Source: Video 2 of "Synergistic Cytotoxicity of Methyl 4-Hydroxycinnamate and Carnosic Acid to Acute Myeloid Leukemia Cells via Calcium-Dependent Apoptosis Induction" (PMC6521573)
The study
The authors treat human acute myeloid leukemia cell lines, and normal blood mononuclear cells for comparison, with plant phenolic compounds alone or in pairs, and test how the cells respond. Two of the compounds are methyl 4-hydroxycinnamate (MHC) and carnosic acid (CA).

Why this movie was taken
It is part of the continuous live monitoring of cultures in an IncuCyte S3 instrument, in which cell area was followed over time. It shows U937 cells, a human acute myeloid leukemia line, treated with MHC+CA; a companion movie shows vehicle-treated cells. The treatment is taken from the supplement's video numbering, as it is not printed in the frames; doses are not given there. Single panel, greyscale, with no fluorescent marker mentioned. Images were taken at x200 once per hour for 24 h. The printed clock runs from 0d 0h 0m to 1d 0h 0m. Scale bar 200 µm; field 0.51 x 0.39 mm.

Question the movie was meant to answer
Do the size, shape or number of the cells change over 24 h of this treatment, and if so, when and how?

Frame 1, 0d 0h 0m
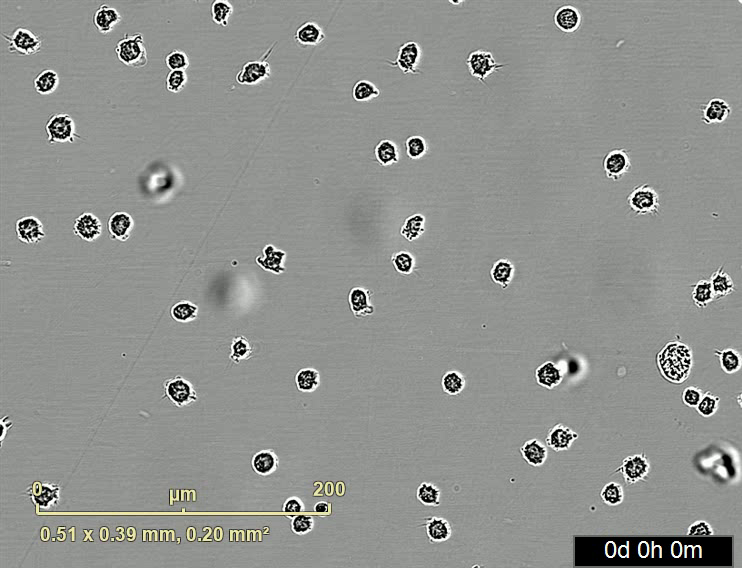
U937 cells are human leukemic blasts arrested at a promonocyte-like stage; they grow mostly in suspension and normally divide about once every day or two. An actin cortex under tension keeps each cell rounded while pushing out and retracting microvilli, filopodia and small ruffles, and ion pumps hold its volume steady. MHC and CA are electrophile-type phenolics that, in other work, activate the Nrf2 antioxidant response and, in combination, trigger calcium-dependent apoptosis in AML cells [PMC8615284]. The movie tests which fate follows here: continued growth, monocyte-like spreading, apoptotic shrinkage and blebbing, or swelling and lysis.

At time zero the population looks largely intact. Some 45 to 50 well-separated cells, mostly about 11–16 µm across, have sharp, refractile margins, which suggests closed membranes, though no viability dye confirms it. Many carry fine spikes, and a few are elongated or have a short tail or lobe, so their cortex is probably active and some may be polarised. Close pairs could be recent daughters or chance neighbours. One much larger, granular cell, roughly 20 by 25 µm, may be polyploid or already swollen and dying; the vehicle culture also holds one at time zero, so it is not an effect of treatment. The blurred bodies probably float above the focal plane.

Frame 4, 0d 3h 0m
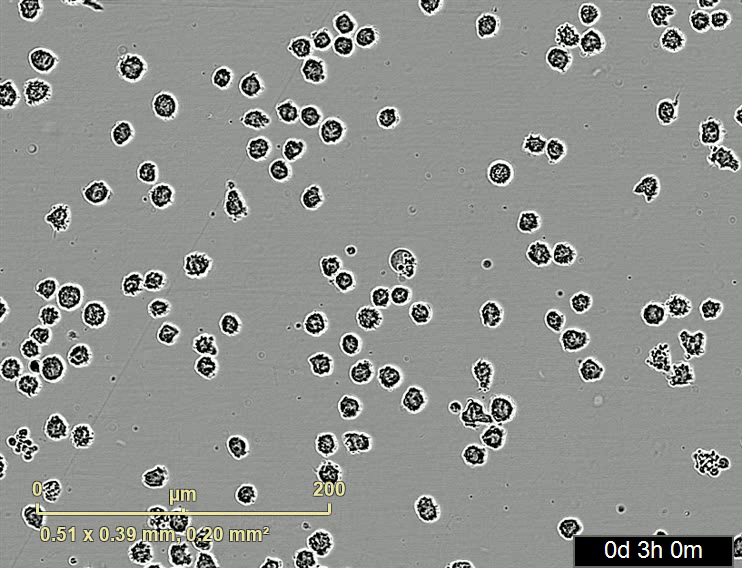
The blasts are still mainly settling onto the dish floor. In-focus cells rise from about 50 to over 90 within an hour and to over 100 by three hours, far too fast for division, and the blurred floating bodies are gone. Because cells shift relative to the fixed scratch in the plastic, individuals cannot be followed reliably from hour to hour.

Most cells keep closed, refractile margins and a similar diameter, so volume control seems to hold. Many have lost their long spikes and carry only short bumps, and the share at least one and a half times as long as wide falls from about a fifth to a twentieth. Vehicle cells stay spiky and angular over the same hours, so actin-based protrusions have probably retracted as an early response to treatment, though the two wells started at different densities.

A small minority is dying. Two cells or small groups now appear as clusters of round vesicles, resembling apoptotic bodies. A pale, swollen cell with its contents pushed to one side suggests membrane failure; a similar one was present at one hour, so a few cells failed very early. Some may have died elsewhere and drifted in. The giant granular cell is last recognisable at two hours; its fate is unclear.

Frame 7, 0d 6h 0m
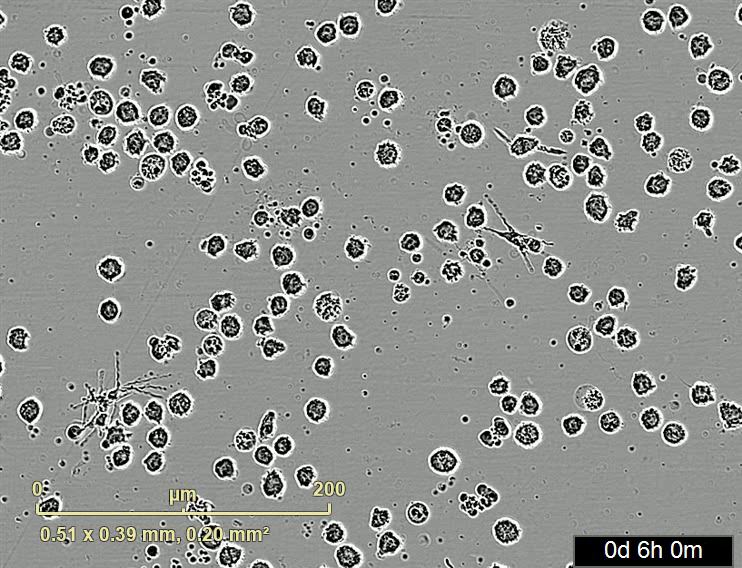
A growing minority of the blasts is now breaking up in a way that looks like apoptosis. Clusters of round vesicles rise from a couple at three hours to roughly ten by six, and isolated round fragments rise from about four to about 25. Most cells remain rounded and refractile, so cells seem to commit at different times. In other work, caspase-3 cleaves ROCK1, and the resulting actomyosin contraction drives blebbing; caspases probably act here, but no reporter shows it.

Long, thin processes, faint at five hours, are prominent by six, some branched and beaded. They resemble the beaded apoptopodia that dying monocytic cells extend and shed as small vesicles [PMC4490561]. The smoother, spindle-like cell could instead be spreading or polarising.

A few pale, enlarged cells with sparse granular contents suggest membrane failure, perhaps secondary necrosis, since few phagocytes would be present to clear corpses. Drift still prevents following individual deaths. The vehicle culture, although more crowded, holds fewer than ten isolated fragments at any of these hours and no such rise, which favours treatment as the cause, with one well of each as the limit.

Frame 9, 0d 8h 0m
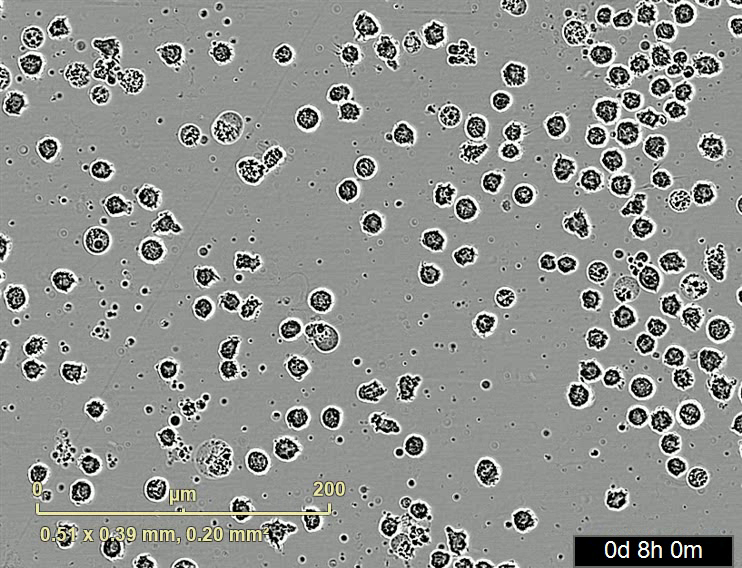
Dying blasts are now showing a second appearance alongside fragmentation: loss of volume control. Smooth, rounded cells with a clear, granular interior roughly double, from about 10 at six hours to over 20 at seven and eight, or more than a tenth of the cells, against about 3% in the vehicle culture. Several, about 20–25 µm across, have a pale, ballooned compartment with granular contents crowded to one side. Probably ATP-starved ion pumps or a leaky membrane let water in, and a blister lifts where the cortex has detached. This could be secondary necrosis after apoptosis, or calcium-driven primary lysis; a permeability dye would be needed to tell them apart.

Isolated round fragments also increase, from about 25 to about 40, although vesicle clusters have not clearly increased. Corpses are probably coming apart faster than anything clears them. The large beaded processes are absent by eight hours, through shedding, retraction or drift, so the spindle cell's fate stays open.

Most blasts remain compact and refractile, many with short spikes. Their crowding on one side reflects drift, not growth.

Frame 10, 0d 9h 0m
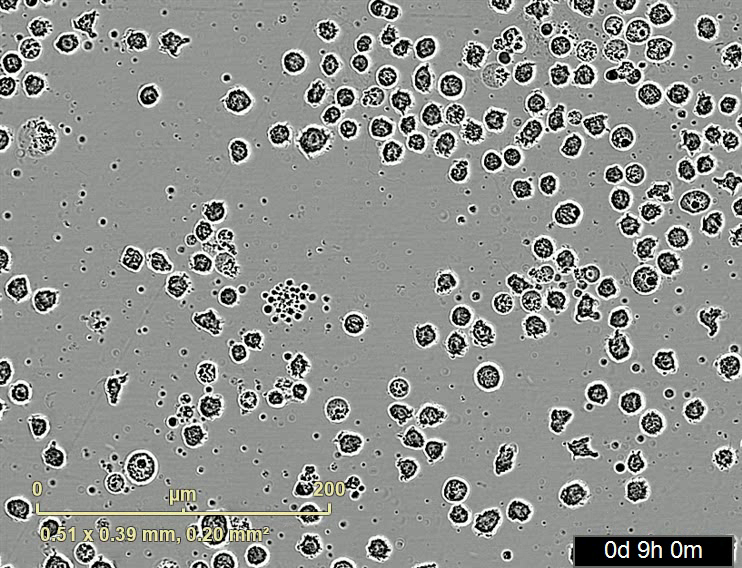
Some blasts are dying by orderly fragmentation, and the clearest case so far is a corpse split into about 25–30 separate round bodies spread over some 35–40 µm. The bodies stay compact and sharply edged, so their membranes have probably resealed around packaged contents, as in apoptotic disassembly; simple lysis would leave a pale ghost. No matching cluster was in view an hour earlier, but the whole population has shifted, so it may have drifted in already broken.

A few rounded, smooth cells hold one dense dark body in a clearer, granular interior, as one did an hour ago. This could be condensed chromatin, a vacuole or an engulfed fragment; only a DNA stain would tell. Pale, ballooned cells persist without a clear increase, so swelling is not accelerating.

Most blasts remain compact and spiky. One joined pair sharing a single margin could be a late division, so proliferation may not have stopped entirely, though simple contact is also possible.

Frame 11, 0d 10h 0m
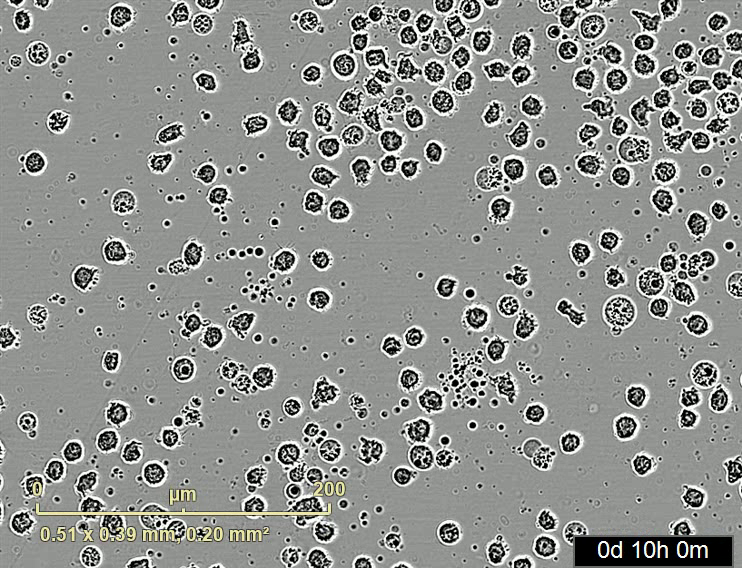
Fragmentation is still consuming individual blasts, and their remains are dispersing. A loose field of several dozen round bodies is about 40 µm across. A second, smaller cluster lies elsewhere, with four or five similar bodies in a row beside it, as a beaded process would leave if it broke up, though chance alignment is possible. Either cluster may be the corpse seen at nine hours, since drift has again moved the whole population. Their bodies vary in size but stay discrete and sharp, so many probably keep sealed membranes. Free fragments are about as numerous as over the last two hours, roughly 40 to 45 isolated ones, so corpses may be breaking up no faster than before, or the debris is drifting out as fast as it forms.

Swelling continues at about its earlier level, near a tenth of the cells. One cell about 22 µm across has granules scattered evenly through a pale interior, and others still have granules crowded opposite a clear blister. These could be stages of one failure of volume control, but no single cell shows the sequence.

A small, dark dumbbell-shaped cell is too shrunken and irregular for a convincing division. Most blasts remain compact and spiky, so death is still asynchronous.

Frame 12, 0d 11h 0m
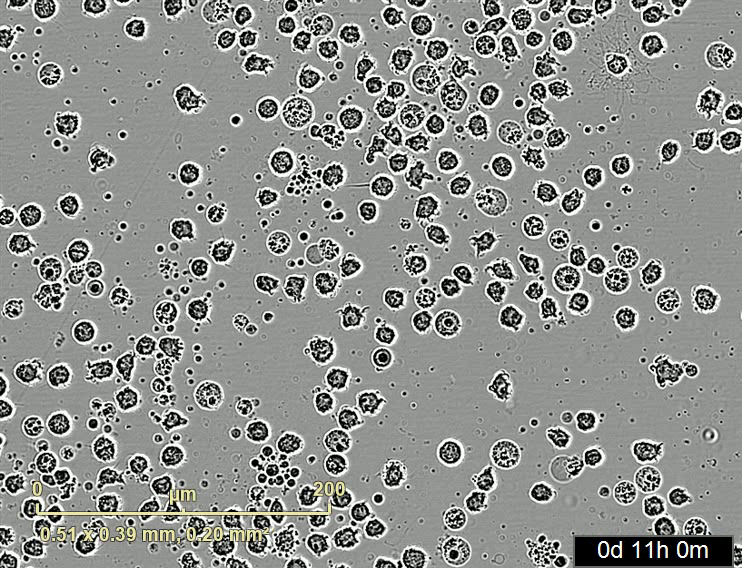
A cell with long, branched processes is in view again, so this form did not end when the beaded processes vanished by eight hours. One compact, spiky cell sits at the centre of a fine, partly beaded network about 60 µm across. It resembles the beaded apoptopodia that dying monocytic cells extend in other work, though it could also be retraction fibres left by a spread cell that has rounded up. A straight, unbeaded process about 16 µm long links one cell towards its neighbour, probably a tether or retraction fibre.

Failing volume control has stopped spreading through the cells in view. Roughly twenty or more are smooth and rounded with scattered granules in a paler interior, and a few carry a clear blister, but this is about the same number as at seven to ten hours, although more cells have arrived. The affected share is therefore steady or slightly lower, near a tenth. At least three loose clusters of discrete round bodies show fragmentation continuing alongside swelling, while many blasts remain compact and spiky.

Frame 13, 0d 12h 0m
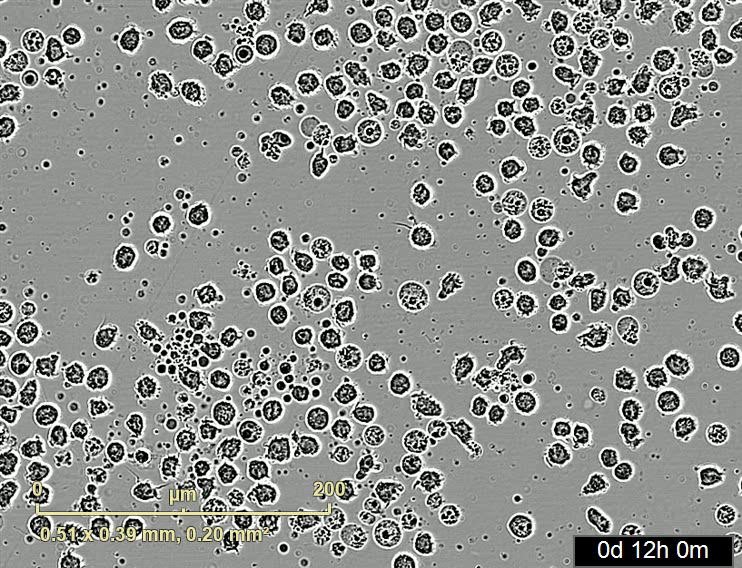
Individual blasts are still being lost to fragmentation, with no sudden population-wide collapse at the halfway point. The densest remnant is a patch of some 30–40 round bodies about 45 µm across, from fine granules to dark spheres of roughly 5–6 µm. Their combined volume could come from one or two blasts. Many keep sharp edges, which suggests resealed membranes, while intact spiky cells lie against them. Contact with debris is therefore not visibly killing neighbours, though whether these blasts engulf any cannot be judged. A looser scatter of spheres nearby may be an older corpse dispersing, or part of the same one.

Swelling looks steady: several cells still carry a clear blister, and smooth, granular cells are about as common as an hour ago, which weakens the case for a rising fraction. The branched network is out of view, with its fate unknown; a few cells bear only short, fine filaments. Most blasts remain compact, and none shows a convincing division. The population has drifted again, so crowding cannot be read as growth.

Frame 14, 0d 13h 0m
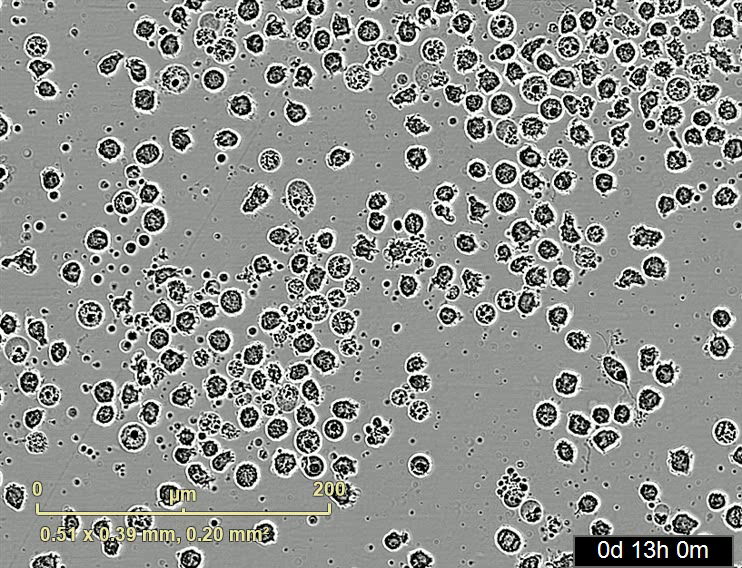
Blasts are still dying one at a time by two routes, and neither has visibly sped up. One fresh-looking corpse is a tight bunch of a dozen or more round vesicles, about 20 by 28 µm. That is roughly the volume of one cell, so it has probably just broken up and not yet scattered. The dense patch seen at twelve hours is no longer recognisable; it may have dispersed, but drift has again rearranged the population.

A spindle-shaped cell, its body about 25 µm long, extends fine processes from both ends, spanning some 60 µm. Its smooth, intact body favours spreading or polarisation, perhaps monocyte-like, over apoptotic disassembly, although beaded material near one tip leaves beaded apoptopodia possible.

Several rounded, granular cells again hold one dense dark body, and a few others have pale blisters, so failure of volume control persists without a clear rise. Most blasts remain compact and spiky, and none is convincingly dividing.

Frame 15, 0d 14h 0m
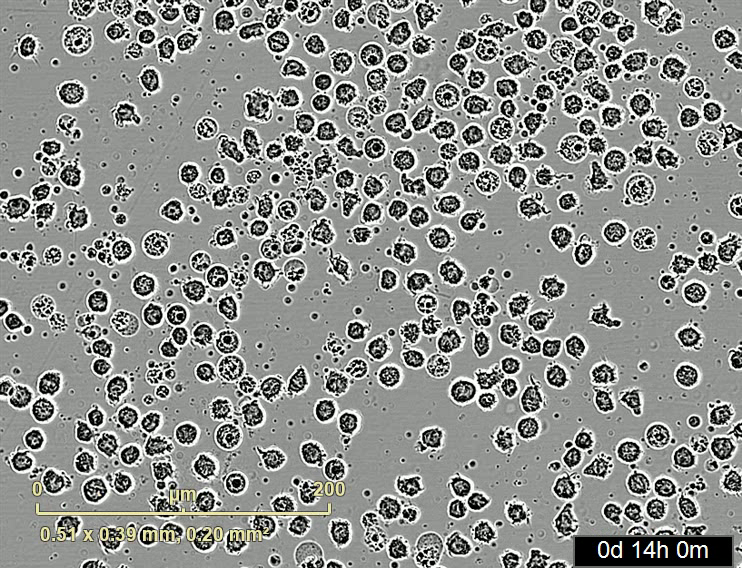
Blasts continue to die one by one, and the new corpses suggest that some are caught early in disassembly. Two are tight groups of a few large, sharp-edged lobes. One, about 18 by 23 µm, is still the size of a single cell, so it is probably coarse blebbing before its pieces separate, driven by cortical contraction. Nearby, a small, dark, shrunken remnant carries a clear blister about 10 µm across. Condensation and blistering can therefore occur together, which weakens the idea of two wholly separate routes of death.

One spiky cell trails a short beaded process, about 11 µm long, perhaps an early apoptopodium or a retraction fibre. The long-armed spindle cell is out of view after another population shift, so whether it was differentiating remains open.

Most blasts stay compact and spiky, and swollen granular cells are about as common as before. Two touching, smooth cells of equal, small size could be daughters, but no cleavage was seen.

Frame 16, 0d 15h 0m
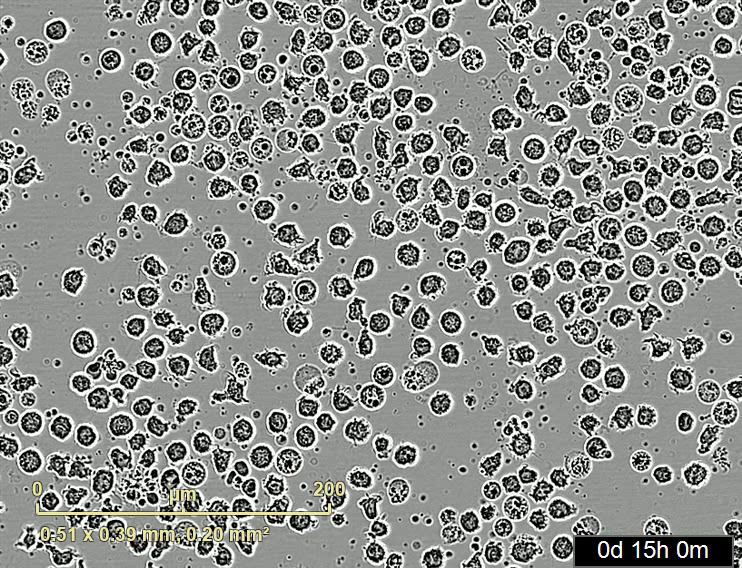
Blasts keep dying one at a time, and swollen cells may linger rather than burst at once. Two pale, ballooned cells, each about 20–25 µm across with granules crowded to one side, lie at nearly the same spacing as a similar pair an hour earlier. If they are the same cells, carried along by drift, that stage can last at least an hour. A shrunken remnant with a clear blister also resembles the one at fourteen hours, but neither match is certain.

Several cells in the crowded area are angular or tapered, with spikes or short tails, and one has a curved arm alongside its body. Cortical actin is probably still remodelling in these cells, and vehicle cells carry similar shapes; none shows sustained spreading. Tight lobed corpses and free fragments persist.

Most blasts remain compact. One cell cut by the edge of the field is barrel-shaped, with dark bars at both ends and a clear middle, as when chromosomes separate in anaphase, so some blasts may still be dividing. Another, an intact oval nearly 20 µm across, could be a large pre-division cell or an early swelling one.

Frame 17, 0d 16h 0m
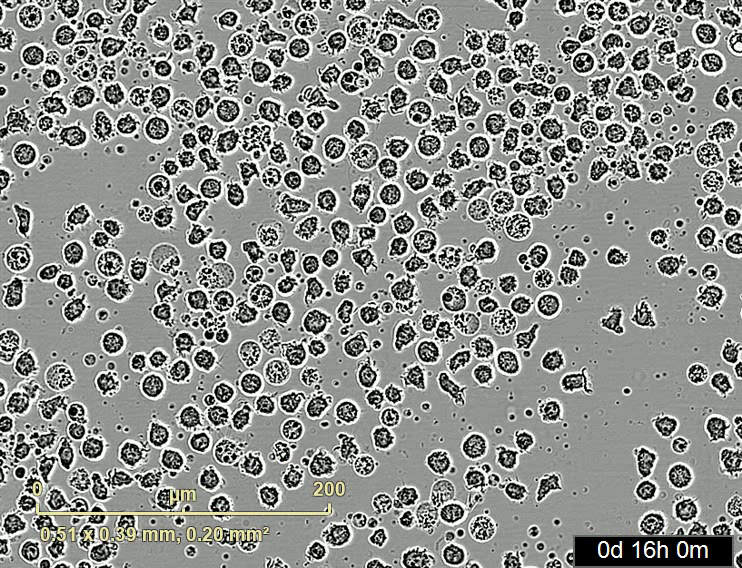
Volume control keeps failing in scattered blasts while the majority stay compact and spiky, so the slow, asynchronous loss continues. Three smooth cells, about 15–19 µm across with coarse, dispersed granules, touch one another around a small patch of debris, and others nearby show similar interiors, some with a pale blister. Local drift could have gathered them, so this is not clear evidence of a rise. Several rounded cells again hold one or two sharply bounded dark bodies, the best about 6 µm wide, which could be condensed chromatin, a vacuole or engulfed debris.

The ballooned pair no longer supports a lasting stage: the closest candidates now lie about 40 µm apart, against 75 µm an hour ago, so the earlier match may have been chance.

Fragmentation persists in a tight, cell-sized cluster of vesicles. A few blasts carry stubby tails or bent arms, so their cortex is probably still remodelling, but none spreads broadly or convincingly divides.

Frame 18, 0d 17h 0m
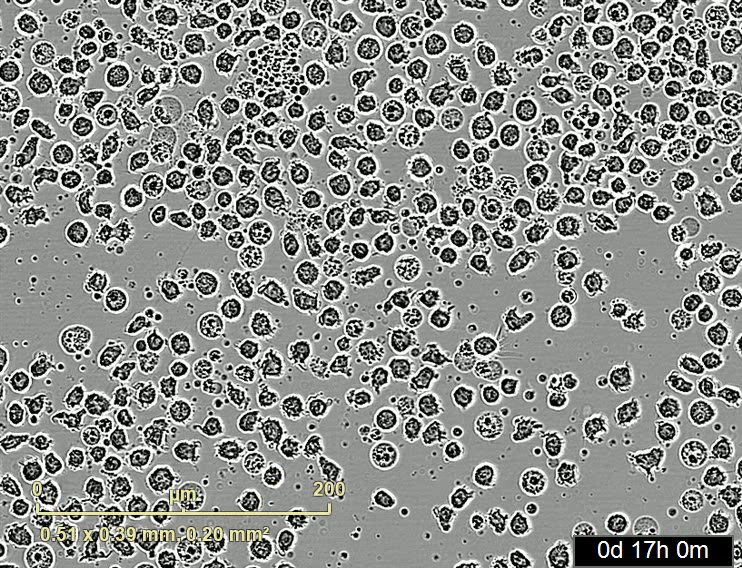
Blasts are still being lost singly, by fragmentation and by failing volume control, while others are probably still dividing. Two equal, spiky bodies, about 23 µm from end to end, are joined across a narrow bridge, as daughters would be late in cytokinesis, though two dying neighbours sticking together could look similar.

The most advanced corpse is a dense patch of some 40 or more round bodies about 35–40 µm across, the largest 5–6 µm wide. Their sharp edges suggest sealed apoptotic bodies, probably from one or two cells. No such patch was in view an hour ago, but the population has shifted again, so it may have drifted in already broken; it could even be the twelve-hour patch returning.

Several pale, ballooned cells are so low in contrast that they have probably leaked much of their content. Beside two such cells, a compact, refractile blast is associated with a fan of straight, unbeaded filaments up to about 20 µm long. These look more like retraction fibres or filopodia than beaded apoptopodia, suggesting local adhesion. About a quarter of the compact cells are now clearly longer than wide, similar to the vehicle culture.

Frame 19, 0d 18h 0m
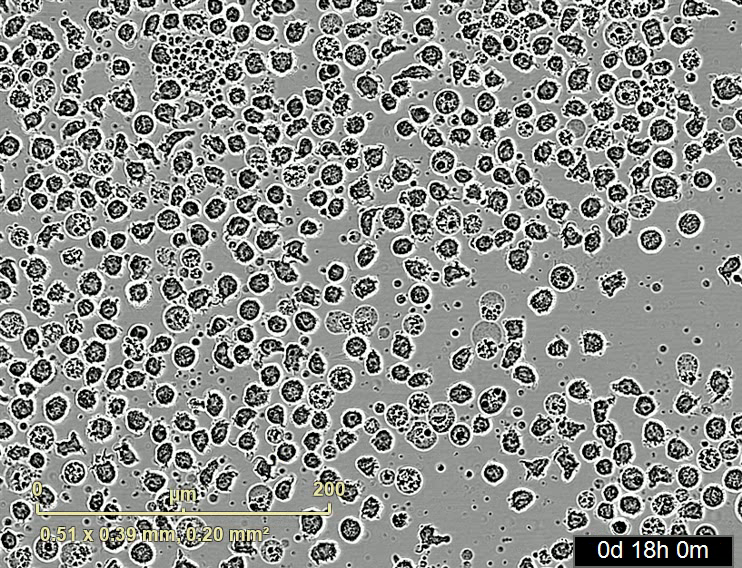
Some blasts are still entering division while others die singly. One barrel-shaped cell, about 12 by 18 µm, has two dark bars lying across it about 10 µm apart with a clear zone between, the arrangement of separating chromosomes in anaphase. No DNA stain confirms it, but mitotic cells of comparable form appear in the vehicle culture.

One corpse's fragments appear to be spreading apart rather than dissolving. The dense patch of round bodies, about 35–40 µm across an hour ago, may be the looser field of several dozen bodies now spanning about 50–55 µm. Many keep sharp edges, so they probably remain sealed, though population drift leaves the match uncertain. A smaller cluster lies among cells on the opposite side.

Failing volume control persists without a clear rise. Two neighbouring cells show clear blisters with granules crowded at one end, as if the membrane has lifted away while the cell body contracts. A touching pair, low in contrast throughout, could be the pale pair from seventeen hours, but the filament-bearing blast is not recognisable beside it. Angular, tapered cells are about as common as an hour ago, and none spreads broadly.

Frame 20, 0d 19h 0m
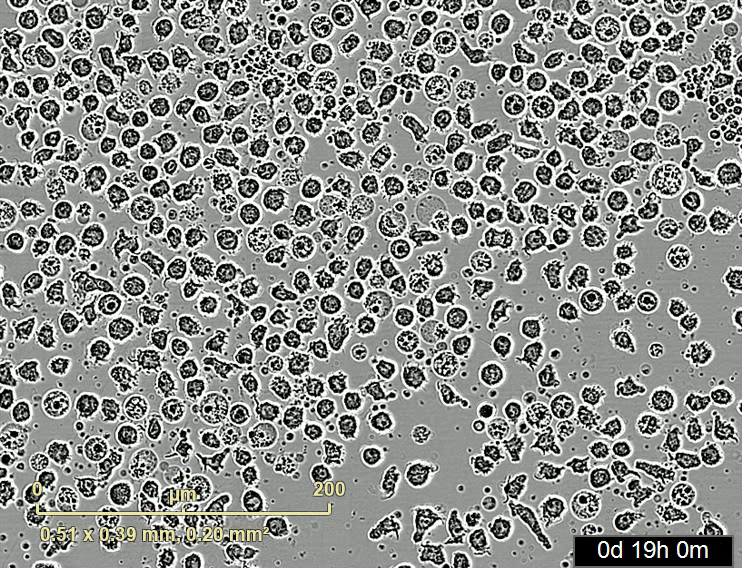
Blasts are dividing in the same field in which others are dying. One barrel-shaped cell carries two dark bars across a clear middle, as in anaphase, and another, about 18 µm long, is pinched symmetrically into two equal lobes, as a cleavage furrow would do. Treatment has therefore probably not stopped proliferation in every cell.

About a quarter of the compact cells are now tapered or angular, only slightly more than an hour ago. One is drawn out to about 40 µm, and another has a broad, fan-like edge, the nearest yet to real spreading. Vehicle cells of the same hour are elongated almost as often, so most of these shapes are probably ordinary cortical remodelling, with no need for monocyte-like polarisation or early disassembly. The few longest cells are more frequent than in vehicle, though crowding and drift may contribute.

At least five rounded cells hold one dense, sharply bounded dark body, still unidentified without a DNA stain. Fragmentation continues in two patches of discrete round bodies, either of which could be the earlier field. A pale, touching or near-touching pair again resembles that of the last two hours, so leaky corpses may persist for hours.

